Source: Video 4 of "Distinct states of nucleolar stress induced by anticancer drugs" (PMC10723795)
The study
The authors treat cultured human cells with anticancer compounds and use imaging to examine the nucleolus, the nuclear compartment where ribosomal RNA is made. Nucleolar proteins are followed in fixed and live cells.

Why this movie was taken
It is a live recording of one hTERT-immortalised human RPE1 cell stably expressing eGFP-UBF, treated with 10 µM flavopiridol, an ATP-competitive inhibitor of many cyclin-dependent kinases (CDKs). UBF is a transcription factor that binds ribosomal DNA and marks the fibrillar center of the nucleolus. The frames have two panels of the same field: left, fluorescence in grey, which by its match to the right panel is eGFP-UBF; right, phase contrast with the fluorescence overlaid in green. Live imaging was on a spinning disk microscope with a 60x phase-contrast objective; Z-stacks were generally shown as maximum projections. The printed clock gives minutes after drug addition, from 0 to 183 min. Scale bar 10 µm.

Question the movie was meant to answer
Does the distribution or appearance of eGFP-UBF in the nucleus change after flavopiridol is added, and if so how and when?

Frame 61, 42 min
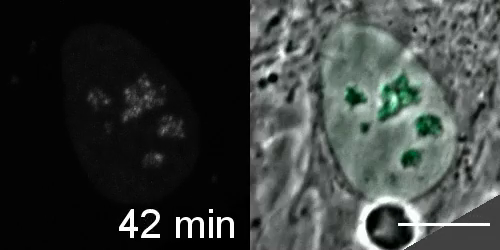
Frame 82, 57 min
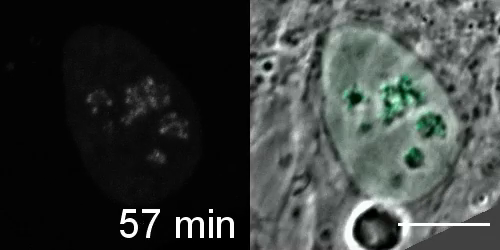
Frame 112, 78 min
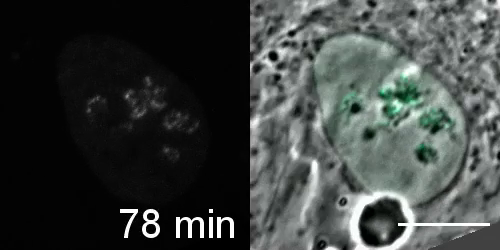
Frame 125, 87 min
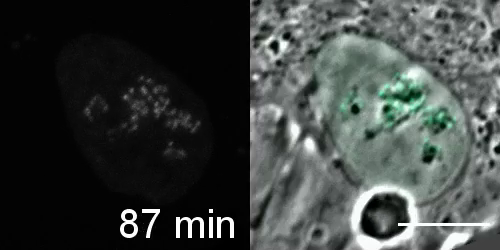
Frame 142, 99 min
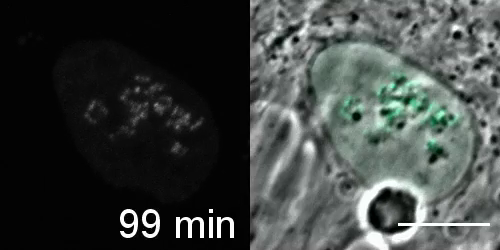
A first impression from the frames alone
Nucleoli come apart into UBF bead chains and UBF-poor dense remnants, without caps. Frames: compact UBF puncta inside phase-dense nucleoli become arcs partly outside the dense material (about 42-78 min), then beaded chains beside dark remnants. The nucleoplasm brightens little and no lasting cap forms. Established: polymerase I blockers gather UBF into caps, and the CDK inhibitor DRB gives rDNA necklaces. Inference: CDK inhibition cuts the contacts between rDNA chromatin and granular material while UBF stays bound, so holding UBF on rDNA and holding the nucleolus together are separable. The background does not predict this split.

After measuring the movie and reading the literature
Drug unravels nucleoli into strings, as already reported
In one cell given a CDK-blocking drug, the protein marking ribosomal genes spreads into beaded strings beside the dense nucleolar leftovers instead of gathering into caps; this is real, but the source paper already reports and pictures it.

What cannot be tested comes first. There is one UBF-flavopiridol cell, no vehicle movie, and no second label in this cell, so the movie says nothing direct about rDNA, Pol I, granular proteins or cause.

What is seen, in 1 of 1 cell: UBF begins as compact puncta inside phase-dark nucleoli, opens into arcs by about an hour, and forms beaded chains from about 108 min. In 4 of 4 main nucleoli its share on phase-dark material falls, from 0.86-1.00 to 0.16-0.33. Over the whole nucleus it goes from 0.91 to 0.28, with 0.21 expected by chance. The result survives three darkness thresholds and a different UBF mask. The fifth, tiny nucleolus began at 0.46 and could not be followed. No cap forms and nucleoplasm brightens by about one grey level.

The comparison is a fair control within limits. With the Pol I inhibitor CX-5461, UBF shrinks into bright caps and its overlap with dense material rises from 0.47 to about 0.8-0.9. That low start shows that absolute values differ between cells. In the flavopiridol nucleolin cell, nucleolin stays on the dense bodies late (0.72-0.79), supporting their identity as granular material, but an earlier threshold gave chance overlap, and NPM1 is mixed, down to chance at 138 min. Shape statistics did not show chains; that rests on the images. Fluorescence is probably projected and phase probably a single plane, so some separation may lie in depth.

UBF staying on rDNA while the nucleolus loses cohesion is supported by the paper's fixed cells, not by this movie: rDNA FISH, loss of POLR1A and of RNA synthesis, Treacle retention, and the same form with three other CDK9 inhibitors but not alpha-amanitin. That CDK inhibition specifically cuts rDNA-granule contacts is untested; loss of new rRNA is as likely an immediate cause.

None of it is new. The source describes this movie as UBF decompacting into dotted strings, prints this cell, shows UBF chains beside nucleolin globules with three CDK inhibitors, and draws the model. Searches found no closer open paper. What is left is an overlap time course in one cell. Verdict: correctly seen, cause only partly supported, already in the source paper.

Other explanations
1) Loss of nascent rRNA or Pol I disengagement is the immediate cause, with no specific rDNA-granule contact under CDK control: about 0.45; untested here. For: RNA synthesis and POLR1A lost. Against as sole cause: CX-5461 gives caps with UBF kept on the remnant, though 5-EU stays near 0.75 there.
2) Indirect effect of Pol II inhibition: about 0.15. Against: alpha-amanitin does not copy it. For: Abraham 2020 as cited in the source.
3) Focus, rotation or projection: under 0.05 for the whole effect. Chains last over an hour in 4 of 4 main nucleoli; late values are stable at 0.27-0.33; CX-5461 goes the other way. Caveat: fluorescence is probably a maximum projection and phase probably one plane, so some 'outside' signal may be out of plane.
4) Bleaching or display scaling: under 0.05; it cannot move signal off dense material.
5) Dying cell: about 0.03; the paper reports reversal, and Video 5 shows it in one nucleolin cell.

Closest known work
PMC10723795 (source, opened): same cell, same drug, same description, same model, plus rDNA FISH, nucleolin, POLR1A, RNA synthesis and selective CDK9 inhibitors in fixed cells. Left over: only a single-cell time course of UBF-phase overlap. PMC3931720 (opened): CDK inhibitors and RNA processing, no mention of nucleoli, not a match. PMC8257543 and PMC9535751 (search openings only, not opened): CDK9 and Pol II. Burger 2010/2013 and Abraham 2020 are cited in the source; they and the DRB necklace papers were not found openly and not read; DRB necklaces are established knowledge.

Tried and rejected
Overlap without the panel offset, replaced. Otsu threshold for nucleolin and NPM1: late nucleolin at chance, contrary to the visible overlap; replaced by brightest-pixel masks, chosen after seeing that result, so this control is weaker than a pre-set one. NPM1 gives a mixed answer either way. Skeleton, component-count and hull measures not used as evidence. UBF intensity dip and recovery not interpreted (8-bit projected display data). Videos 1 and 6 not opened.

